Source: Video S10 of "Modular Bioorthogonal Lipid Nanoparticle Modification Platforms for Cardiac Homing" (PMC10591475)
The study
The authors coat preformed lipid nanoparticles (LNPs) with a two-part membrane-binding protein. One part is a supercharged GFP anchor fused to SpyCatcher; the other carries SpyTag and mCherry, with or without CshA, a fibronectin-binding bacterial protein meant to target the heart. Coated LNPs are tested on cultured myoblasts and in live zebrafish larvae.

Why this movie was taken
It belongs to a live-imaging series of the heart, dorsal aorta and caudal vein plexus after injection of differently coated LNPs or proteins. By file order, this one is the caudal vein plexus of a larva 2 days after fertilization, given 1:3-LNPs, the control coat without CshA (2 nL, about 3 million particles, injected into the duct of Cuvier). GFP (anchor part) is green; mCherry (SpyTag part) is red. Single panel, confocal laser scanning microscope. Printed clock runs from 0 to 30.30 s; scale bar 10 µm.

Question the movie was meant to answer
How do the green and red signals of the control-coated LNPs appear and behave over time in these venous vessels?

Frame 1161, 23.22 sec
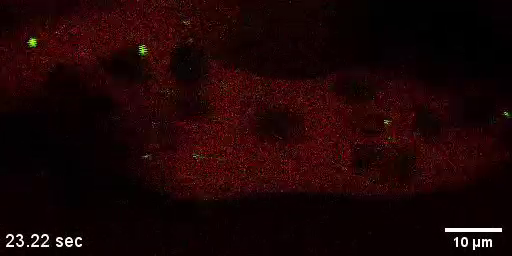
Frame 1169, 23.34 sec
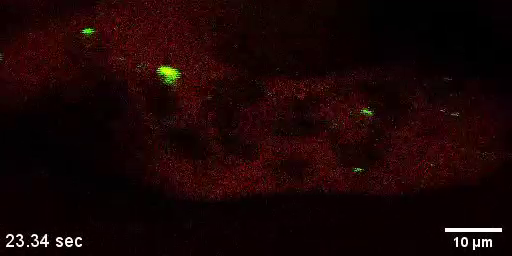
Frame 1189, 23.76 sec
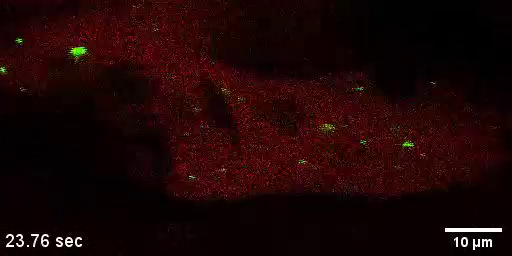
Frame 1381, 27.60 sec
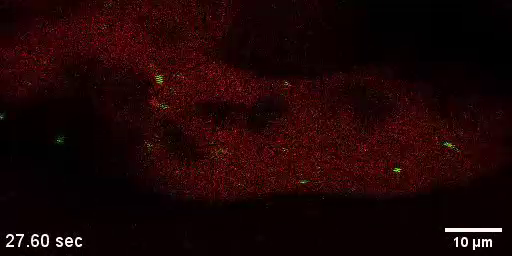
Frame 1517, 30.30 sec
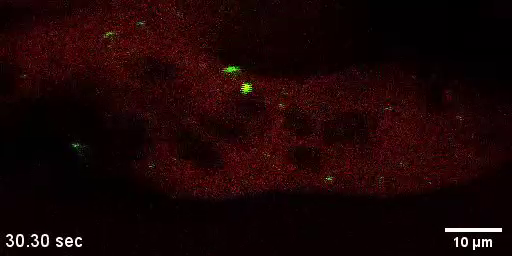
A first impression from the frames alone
A GFP-only punctum creeps toward the main lumen at micrometres per second and nearly stops. Seen: a GFP punctum without evident mCherry stays visible from about 26.64 s to the end. It advances only about 4 µm and is almost stationary between 29.46 and 30.30 s, when it has a faint grainy skirt. Luminal clusters meanwhile move tens of µm in 0.06 s. A link back to a punctum at 25.02 s is inferred. Known: vesicle transport in scavenger endothelium or macrophages runs at roughly this speed. Inference: this may be early uptake and transport of anchor separated from mCherry, or a particle settling in a vessel that is losing flow. It is the only object whose dynamics look cellular rather than flow-driven.

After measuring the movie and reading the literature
A glowing speck creeps beside a fish vein
In one movie, one green speck with a faint tail creeps about 4 µm beside a zebrafish tail vein over four seconds, shaking at the heartbeat rate like a speck held on the vein wall; whether it is stuck to the tissue, inside a cell or drifting in a slow channel could not be tested.

What cannot be tested comes first. Whether this speck is inside a cell, stuck to the wall or drifting needs a z-stack and cell reporters, which this movie lacks. The one available test of attachment to the neighbouring tissue gave no usable signal. This is one object, in one movie, for 3.7 s.

The first reader saw a green speck creeping in a plasma-dark island beside the caudal vein. It is real: linked in 63 consecutive decoded frames, while shuffled frames give no track of four. It moves 4.0 µm along and 1.4 µm down, then nearly stops. Motion along the island exceeds pure diffusion (p 5e-5), and vessel drift is excluded. Its speed is not steady, but diffusion could explain the unevenness, so starts and stops as a transport signature are undecided.

Parts of the first reading fail. Another green spot holds on the ventral wall for 1.7 s, so this is not the only slow object. Missing red does not mark it out, since 580 bright luminal detections lack red excess too. The link to the punctum at 25.02 s is not established.

The speck shakes at 3.17 Hz in phase with the lower vessel wall, and by nearly as much as the one clear wall-held spot (1.09 against 0.91 px). That suggests it is held by tissue. Against this, it shakes about twice as much as the lower wall, the upper wall barely shares the pulse, and only 1 of 3 wall regions in S7 shows a clear pulse. A vesicle in a cell would shake too, so the pulse does not refute transport.

Its tail travels with it and grows, which suggests a cluster or labelled cell edge more than a lone vesicle. I favour a tissue-held GFP-bearing object (0.5), with intracellular transport and slow-channel drift at 0.2 each.

Elsewhere, S7 and S13 hold long-lived green spots, S9 and S19 none, but a clean creeping object appears in 0 of 4 movies, with one doubtful case in S13.

The paper's text, Figure 6 and Figure S27 do not report it. The nearest paper opened tracks nanoparticles moving slowly and directedly in zebrafish brain vessel walls. What is left is one short example at another vessel with another particle: ordinary, and of low interest without depth and cell markers.

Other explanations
1. Vesicle transport in a scavenger endothelial cell or macrophage (about 0.2). FOR: directed micrometre-per-second motion in a plasma-dark place; shared shaking fits, since a vesicle moves with its cell. AGAINST: the tail travels with it, suggesting a larger object; stop-and-go not established. No reporter.
2. Particle drifting in a side channel with little flow (about 0.2). FOR: uneven speed can be diffusion on drift; fluid and particle may also shake with tissue; the doubtful slowing object in S13. AGAINST: island darker in plasma red than tissue below it; pulse across and not along the path.
3. Depth change sweeping a slanted GFP-lined structure through focus (about 0.1). FOR: spot and tail brighten as they move. AGAINST: steady vessel outline. Not excluded without z.
4. Frame drift or chance linking: rejected.

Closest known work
PMC12363862 (passages read), nearest: upconversion nanoparticles in live zebrafish larvae. In the brain vessel wall they move slowly (<1 µm/s) but directedly at times, then <2.8 µm/s, read as uptake and transcytosis; heartbeat motion is filtered out. Same: speed range, directed motion, zebrafish vessel, heartbeat motion. Differs: brain vessels, tracks up to 10 min, vessel context in 3D. Left as new here: only one short example in the caudal plexus with a protein-coated LNP.
PMC7371701 (passages read): cationic liposomes as immobile puncta on vessel walls, circulating aggregates, macrophage uptake; no creeping track in the passages read.
PMC9665412 (passages read): Stabilin-2 dependent uptake by caudal vein scavenger endothelium, imaged 1 h after injection; static.
PMC8384253 (passages read): EVs moving fast in caudal venous flow and inside a macrophage; no slow wall track in the passages read.

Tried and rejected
Image drift and chance linking: rejected. Steady velocity plus noise: rejected; stop-and-go beyond diffusion: undecided. First automatic tracker locked onto the wrong region. Heartbeat-locked advance in x: not significant. A 0.79 Hz peak in x was not used, as the record is short and the filter favours low frequencies. Pulse at island and left lumen edges: no usable signal; upper wall nearly none. Two puncta present together at frames 1294-1312: within noise. S13 object: no clear pulse, track doubtful. S7 patches: the pocket patch shakes at that fish's 3.46 Hz (R² 0.39), but the other two wall regions do not clearly (R² 0.03 and 0.05), so wall-held signal does not always show the pulse. Punctum brightness is weakly pulsed at 3.17 Hz (R² 0.22) but also near 5 Hz (0.19), so depth pulsing is unclear.

